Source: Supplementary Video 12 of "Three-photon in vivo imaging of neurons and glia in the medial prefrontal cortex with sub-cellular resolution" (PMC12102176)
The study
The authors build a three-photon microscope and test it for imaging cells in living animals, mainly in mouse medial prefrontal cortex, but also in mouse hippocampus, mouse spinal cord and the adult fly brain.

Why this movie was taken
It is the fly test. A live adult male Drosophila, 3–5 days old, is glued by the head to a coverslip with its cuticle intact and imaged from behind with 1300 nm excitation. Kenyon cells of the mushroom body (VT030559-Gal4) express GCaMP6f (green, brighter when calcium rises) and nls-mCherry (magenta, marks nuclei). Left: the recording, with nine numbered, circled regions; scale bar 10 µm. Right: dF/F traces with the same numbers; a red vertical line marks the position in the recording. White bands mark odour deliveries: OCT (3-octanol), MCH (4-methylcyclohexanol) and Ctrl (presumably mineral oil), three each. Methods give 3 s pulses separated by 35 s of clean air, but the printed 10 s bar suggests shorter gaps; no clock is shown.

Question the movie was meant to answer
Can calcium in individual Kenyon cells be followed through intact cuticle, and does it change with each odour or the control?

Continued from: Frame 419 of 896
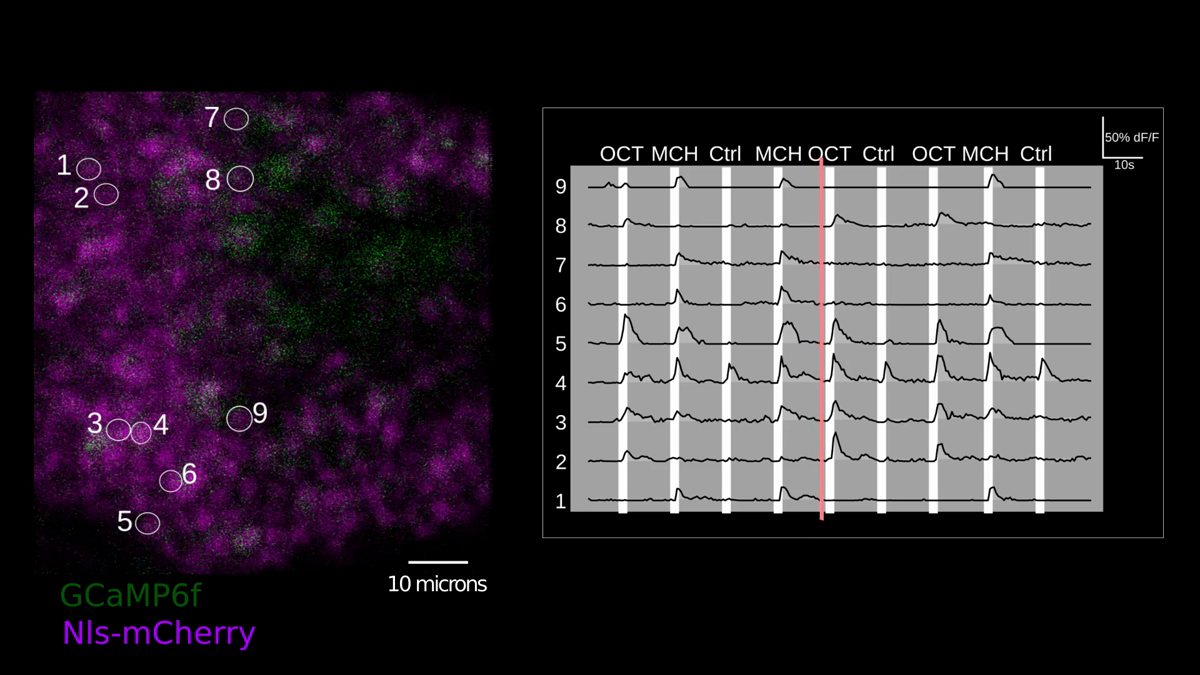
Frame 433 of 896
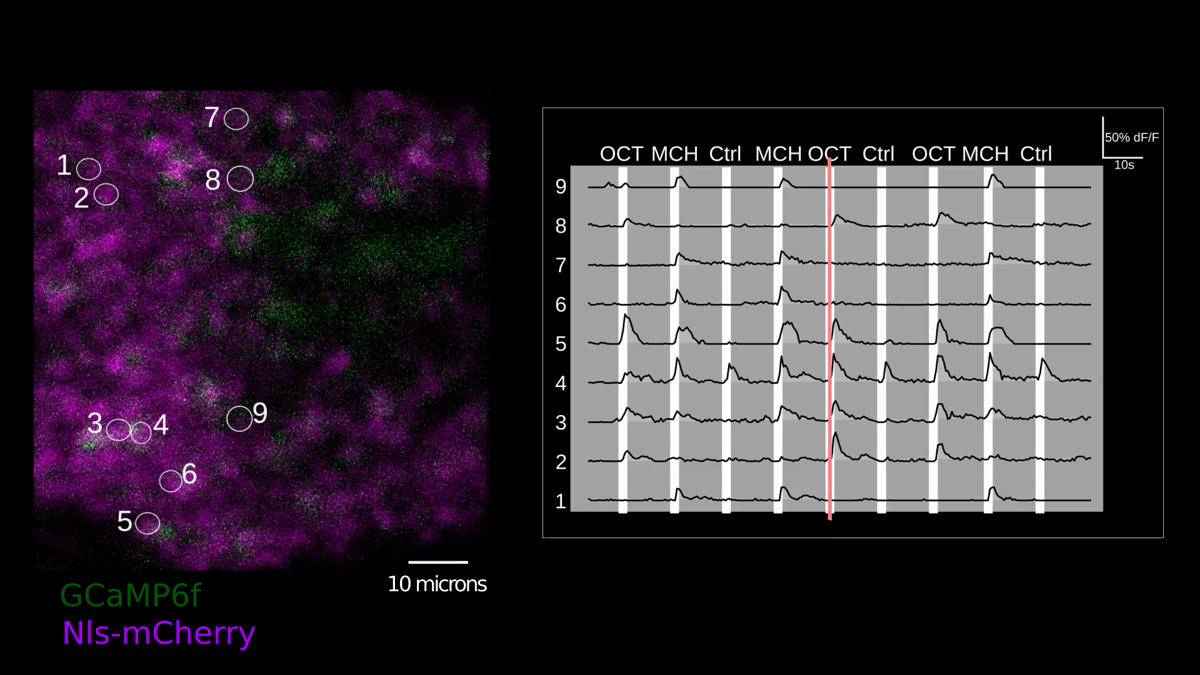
The second OCT pulse is now under way, and the first Kenyon cells are beginning to respond. GCaMP6f stays low in the circled cells until the pulse starts, then appears in and around cell 4, and a small flare emerges beside circle 5, where earlier flares have also sat slightly outside the circle. The cursor is still inside the odour band, at the foot of the rising traces, so this is response onset rather than peak. Cells 2 and 8, which answered the first OCT pulse, are not yet clearly bright; odour arrival and the build-up of somatic calcium could both add delay. Cells 1, 6, 7 and 9 remain dim.

The neuropil-like zone brightens slightly, consistent with driven claws or neurites. The uncircled neighbour below cell 3 started brightening before the pulse, so its rise cannot all be odour-driven. Recovery of mCherry in nearby nuclei suggests that tissue returning to the plane contributes.

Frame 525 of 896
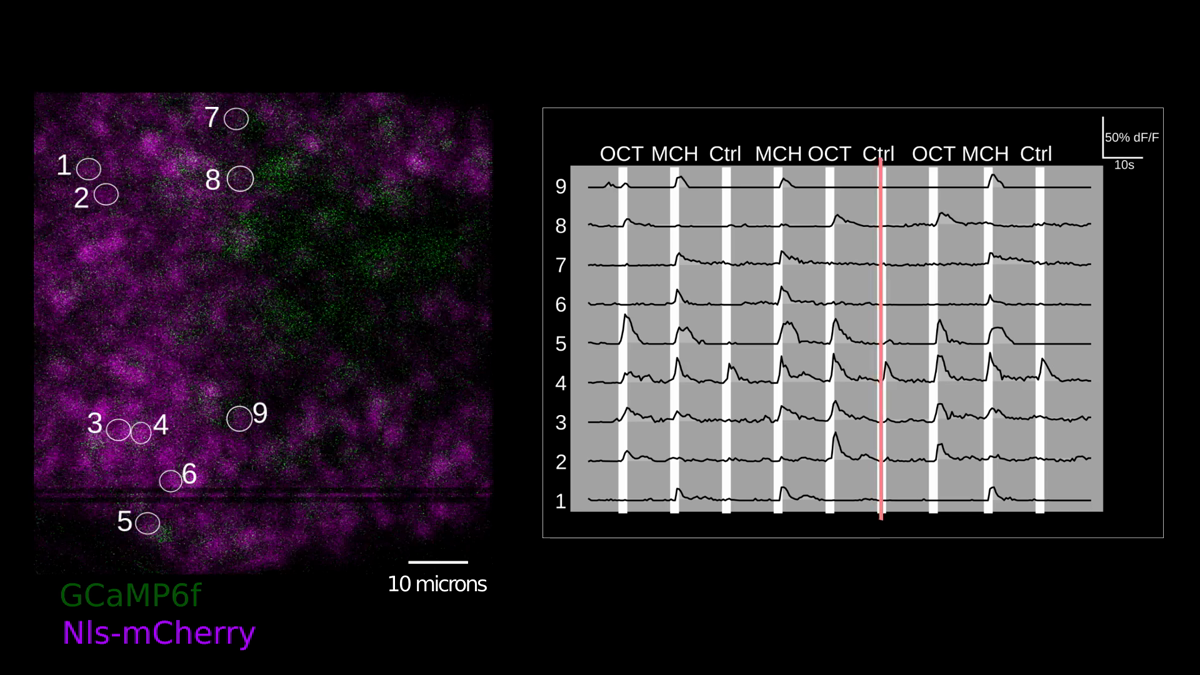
The second OCT pulse recruits the same circled Kenyon cells as the first: traces 2, 3, 4, 5 and 8 rise, while 1, 6, 7 and 9 stay near baseline. Near the peak, GCaMP6f is bright in or beside 2, 3, 4 and 5, and in scattered uncircled somata, including the ones beside 7, above 3 and 4, and between 1 and 8 that also answered the first OCT pulse. Cells 2 and 8 were therefore slow to show their calcium rise, not unresponsive. With odour order reversed and both odours repeated, overlapping but distinct ensembles now look reproducible, as expected if each cell keeps its own input mix. Response size is less stable: cell 2 and the cell in circle 5 (trace 4) more than double their first OCT response, to about 30% dF/F, while circle 4 (trace 5) is slightly lower, through altered drive or slight movement.

Most somata dim quickly, and trace 8, which peaks about half a second later by the printed bar, keeps a tail. The neighbour below 3 brightens again in clean air, but its mCherry rises with it, so this is probably movement into the plane. The frame falls midway through the second control pulse: most circled cells look quiet, while a flare is just starting beside circle 5 as trace 4 begins to rise.

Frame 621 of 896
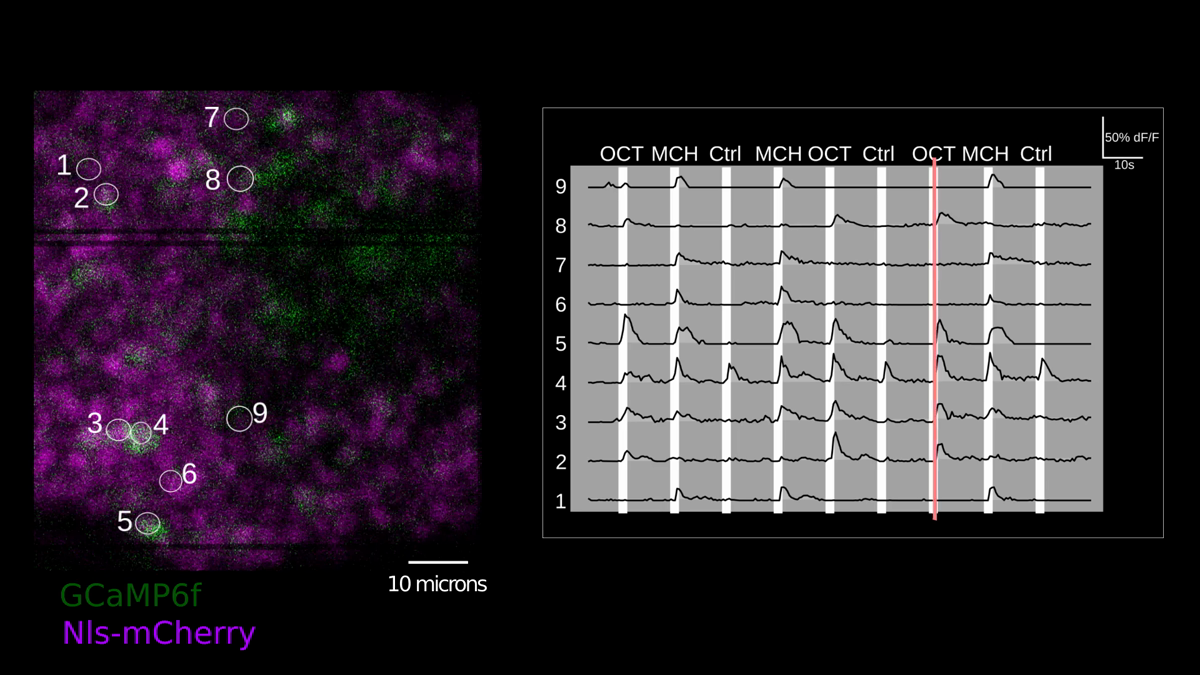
The third OCT pulse is recruiting the familiar OCT-responsive Kenyon cells after a quiet spell. GCaMP6f stays low in the circled cells through clean air, then brightens during the pulse in or beside 2, 3, 4 and 5, and in uncircled somata including one beside 7 and one above 3 and 4. Cells 1, 6, 7 and 9 stay dim. OCT has now come first, after MCH and after control, so this ensemble probably depends on odour identity rather than sequence. Trace 8 has barely begun to rise, and it also peaked late in the second OCT trial; weaker or later drive could explain the lag.

Earlier in the interval, the cell in circle 5 flared again to the second control, peaking at the pulse's end and decaying over a few seconds; the plot shows this as trace 4, about 20% dF/F as in the first control. Circle 4 showed little change. The repeat makes chance firing unlikely and ties the response to the circle 5 soma. Two uncircled somata, between 1 and 8 and above 3 and 4, also brightened with the control. Both answer OCT and neither answered MCH, so an OCT-like smell left in the line is a plausible cause for them, while solvent or airflow remains possible for circle 5.

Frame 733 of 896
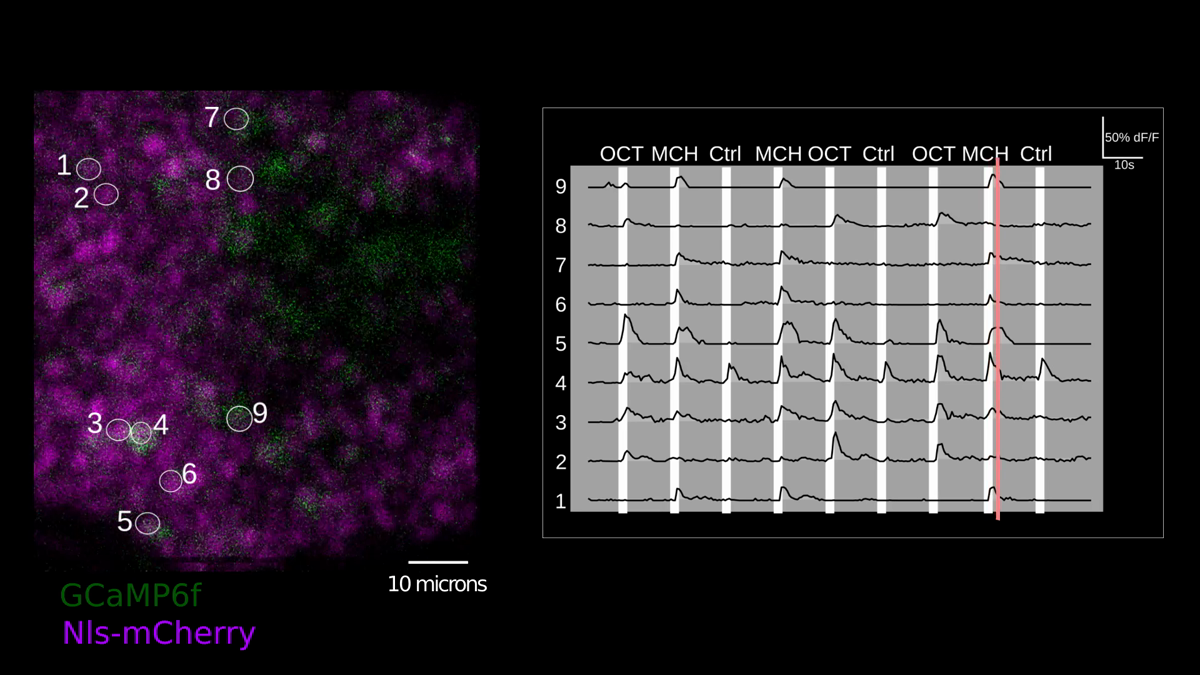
The third MCH pulse has again recruited the MCH-responsive Kenyon cells, after the OCT ensemble returned to rest. During recovery from OCT, GCaMP6f fades quickly in and beside 2, 4 and 5, falling by half in about a second and a half by the printed bar, while trace 8 peaks slightly later and takes about two and a half. The neighbour below 3 brightens in clean air together with its mCherry, so movement explains it.

With MCH, traces 1, 4, 5, 6, 7 and 9 rise together and 2 and 8 stay nearly flat. Trace 3 rises about 11%, half its last OCT response, with possible light from its neighbour at 4. Just after the pulse, GCaMP6f remains clear at circles 4 and 9, but 5 and 6 are already dimming. The plateau at circle 4 is plotted as trace 5 and the short peak at circle 5 as trace 4, as in the earlier MCH trials. The uncircled somata beside 7, above 3 and 4, and between 1 and 8 that brightened with OCT stay dim, so selectivity extends beyond the circled cells.

Three matching trials support stable tuning, probably from fixed input mixes. The response of 6 is about half that in trial two, perhaps through adaptation or slight movement, whereas 7 is nearly unchanged.

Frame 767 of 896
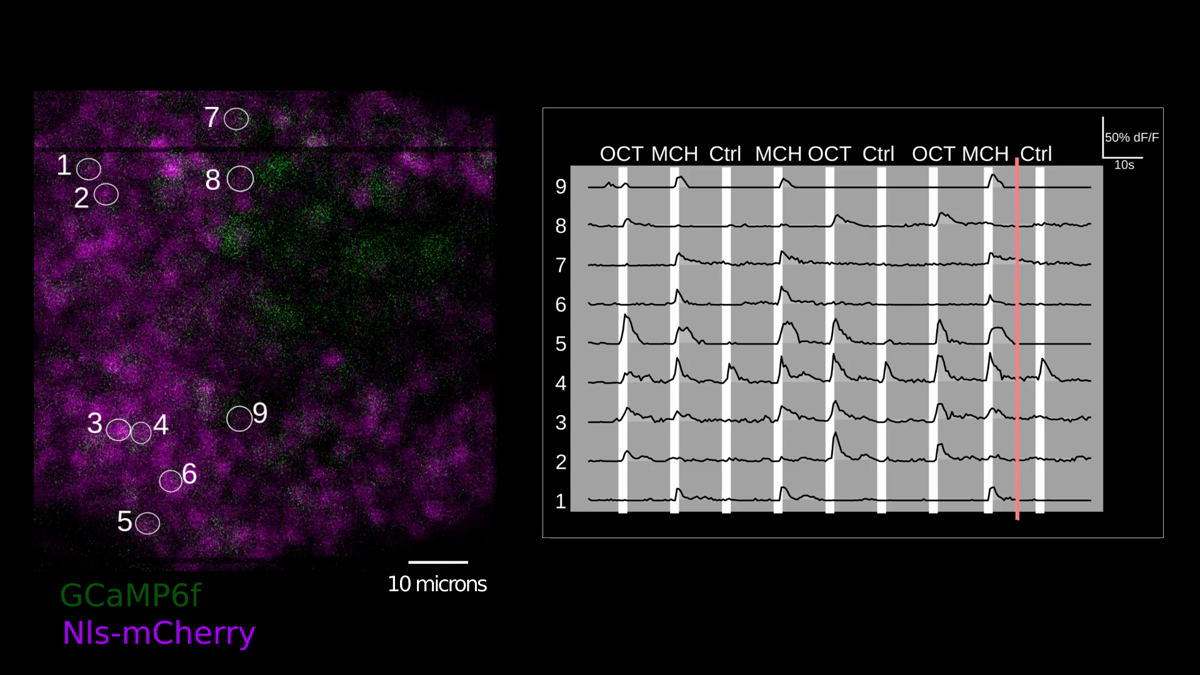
The MCH-responsive Kenyon cells are returning to rest in clean air before the third control pulse. GCaMP6f beside 5 and around 9 fades first, then the brighter glow at 4 shrinks over successive frames to a faint residue. Several uncircled somata below 9 also dim. Most of this happens while the mCherry nuclei are still recognisable, before they smear briefly and then partly sharpen. Falling calcium therefore explains the decline better than loss of focus, probably because odour drive ends and pumps clear the remaining ions.

Trace 5 drops from its plateau to baseline in step with the glow at circle 4, and trace 4 has fallen earlier, with circle 5, again with the numbers exchanged. Trace 7 keeps a low tail, as it did after earlier MCH pulses, perhaps from slower clearance or weak continued firing. The soma between 4 and 9 remains visible, supporting high resting fluorescence there. The cell in circle 5 is nearly at rest, so the coming control can test its unusual response with little MCH signal left over.

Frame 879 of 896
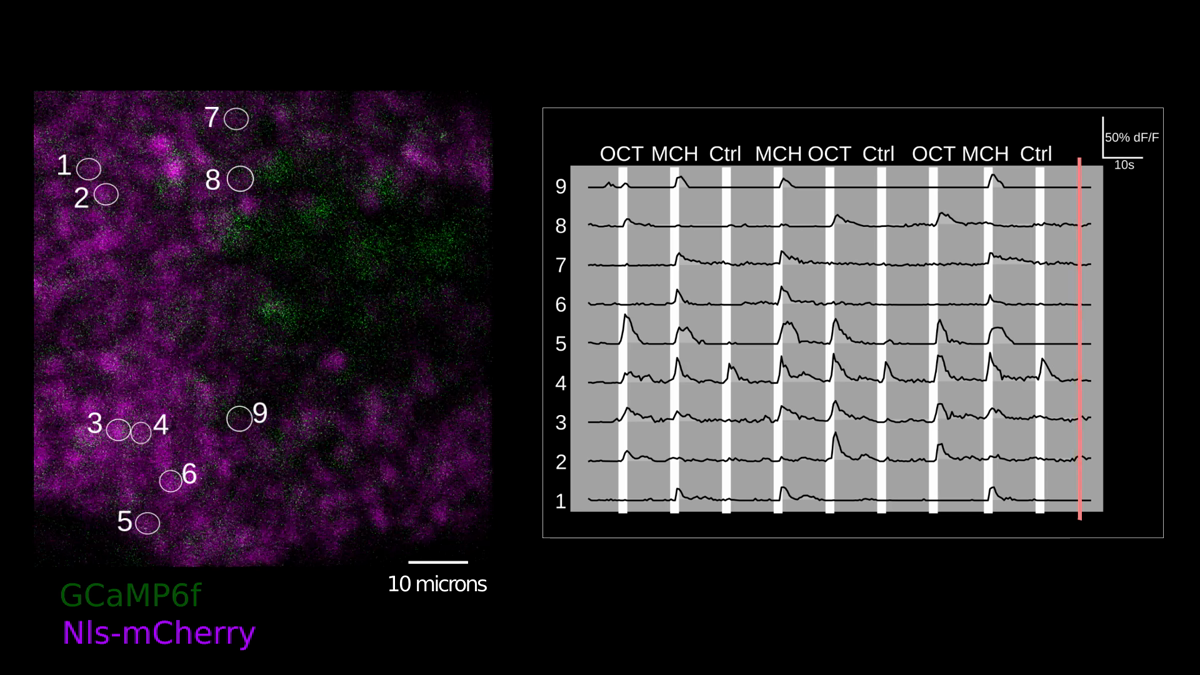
The third control pulse leaves most Kenyon cells at rest, with the cell in circle 5 again the exception. Its GCaMP6f, now squarely inside the circle, flares during the pulse and fades within a few seconds. The plot carries this as trace 4, which peaks near the pulse's end at about 20% dF/F, while circle 4, cell 3 and MCH-responsive 1, 6, 7 and 9 stay flat. This cell has now brightened with all nine deliveries, controls following both MCH and OCT, so chance firing is unlikely, and input from solvent, an airflow cue or a smell shared by every line is plausible. The uncircled somata between 1 and 8 and above 3 and 4 brighten too, as they did with OCT but not with MCH, which suggests that the control may carry an OCT-like odour.

The compact spot at the neuropil-like zone's edge brightens a little around the control, fades, then brightens again in clean air. The fading and return run with its local mCherry, so movement probably dominates.

The population ends quiet. Across three trials each, OCT and MCH recruited reproducible, overlapping ensembles, supporting cellular-scale recording through intact cuticle, provided that the exchanged numbers 4 and 5 are read correctly.

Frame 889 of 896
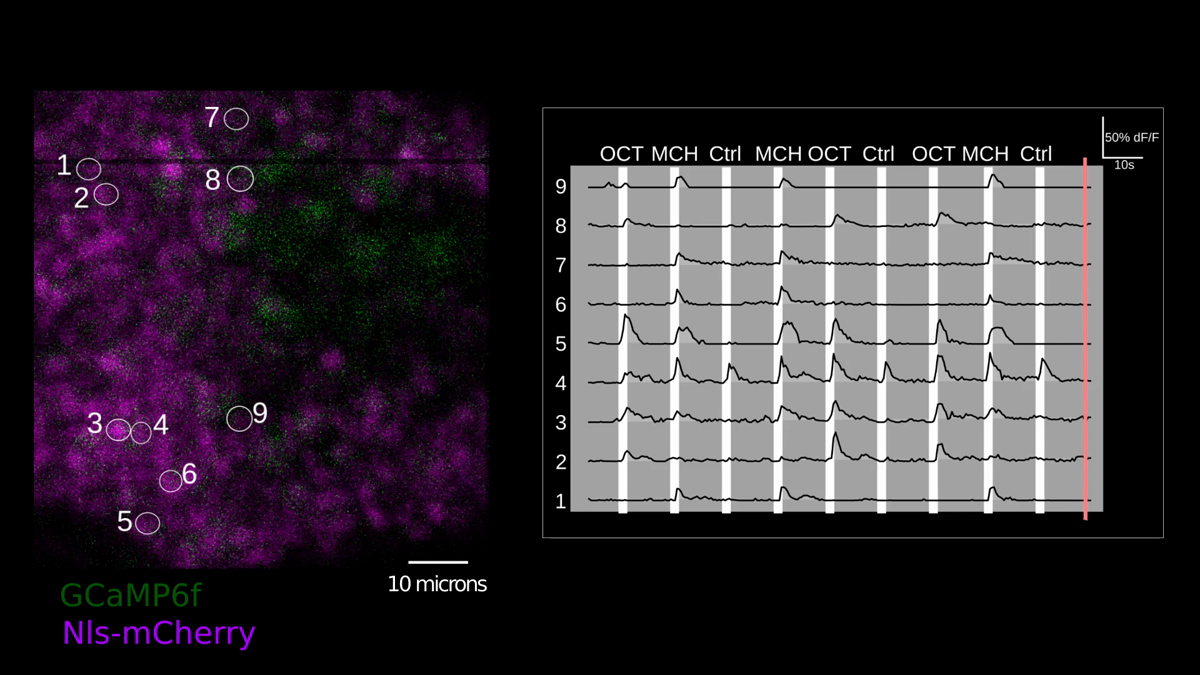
The Kenyon cells remain at rest in clean air, well after the last control pulse. None of the nine cells shows a clear new calcium transient: the cell in circle 5 (trace 4) has settled after its control response, and the MCH- and OCT-responsive cells stay dim. With no odour drive, coincident input probably rarely brings these cells to threshold. Trace 2 wavers slightly near the end, but circle 2 shows no distinct GCaMP6f brightening, so this is weak evidence of firing.

The compact spot at the edge of the neuropil-like zone dims modestly, as does the faint GCaMP6f below cell 3. mCherry falls with the glow below 3, brightens in the nucleus at circle 3 and dims in the uncircled cell between 1 and 8. The brain has therefore probably shifted slightly, which explains these changes as well as falling calcium would. Diffuse neuropil GCaMP6f persists without a sustained rise, consistent with resting indicator fluorescence.

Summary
Kenyon cells receive odour drive from projection neurons; known sparse wiring and APL inhibition (PMC8741211), neither imaged here, should let few cells spike, and GCaMP6f reports the resulting calcium. The movie shows no clock, so times are frames, with pulses read from the trace cursor. Traces 4 and 5 are exchanged relative to the circles: in every trial trace 5 follows GCaMP6f in circle 4, and trace 4 follows circle 5. The cells began at rest (frame 1). OCT pulses (about frames 57–72, 426–440, 609–624) raised calcium in cells 2, 3, 4, 5 and 8 (notes 79, 525, 621). MCH pulses (about 148–164, 333–348, 707–722) raised 1, 4, 5, 6, 7 and 9, and trace 3 by 10–15% dF/F against 16–24% to OCT, partly perhaps light from its neighbour (233, 379, 733). Controls (about 241–257, 519–533, 800–814) clearly raised only the cell in circle 5 among the nine, plotted as trace 4, and two uncircled OCT-responsive somata. Calcium fell within several seconds by the printed bar, and cells were near rest before each next pulse and at the end (889). Nuclear mCherry blurred and changed brightness at intervals, so the brain moved slightly in depth throughout; several glows between pulses followed mCherry and are probably movement.

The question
The movie answers it partly. Nuclei and local calcium rises are resolved through intact cuticle, and the cells change with odour: OCT and MCH recruit overlapping but distinct sets, repeated in three trials with their order swapped in the second block. Uncircled somata are selective too. The control is not fully silent: the cell in circle 5 answers it each time. The sequence before 233, then 379, 525, 621 and 733, shows odour selectivity best; 311 and 879 show the control. With numbers 4 and 5 exchanged, circles and traces agree closely, although circles 3 and 4 touch, focus drifts and the flare at 5 sits about 2 µm off centre in some trials. This is one fly with nine chosen cells, so the sparseness of the whole population is not measured.

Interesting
1. The cell in circle 5 rises to all nine deliveries, about 20% dF/F to each control. Two uncircled somata, between 1 and 8 and above 3 and 4, answer OCT and the controls (the second only weakly to the first control) but not MCH. The responses are secure, the cause is not. A general airflow cue would also drive the uncircled pair during MCH, unless MCH recruits extra inhibition, so residual OCT or a similar smell in the control line is a good guess for them; solvent or airflow could still drive circle 5. Compare clean-air valve switching, fresh mineral oil through a new line, and antenna-removed flies.

2. The cell in circle 4 is sharply peaked to OCT (about 2.4 s at half height by the printed bar) but holds a plateau to MCH (about 4 s) in all three trials. Its flare occupies the same place for both odours, so one cell probably shows both shapes. Clearance alone would not predict this, so drive or inhibition may differ in timing. My confidence is moderate, because an unresolved neighbour could be mixed in. Single-cell labelling or voltage imaging, with odour concentration measured at the antenna, would test it.

3. Trace 7 falls slowly after every MCH pulse, by half in about 2 to 3 s against 1 to 1.5 s for trace 1. Trace 8 peaks about half a second late in the second and third OCT trials, with clearly slow decay only in the third. Kenyon cell somata are known to hold odour-specific calcium after an odour ends (PMC5960692), so this could be prolonged firing or slow clearance. Electrical recording, or direct optogenetic pulses comparing calcium decay between cells, would test it.

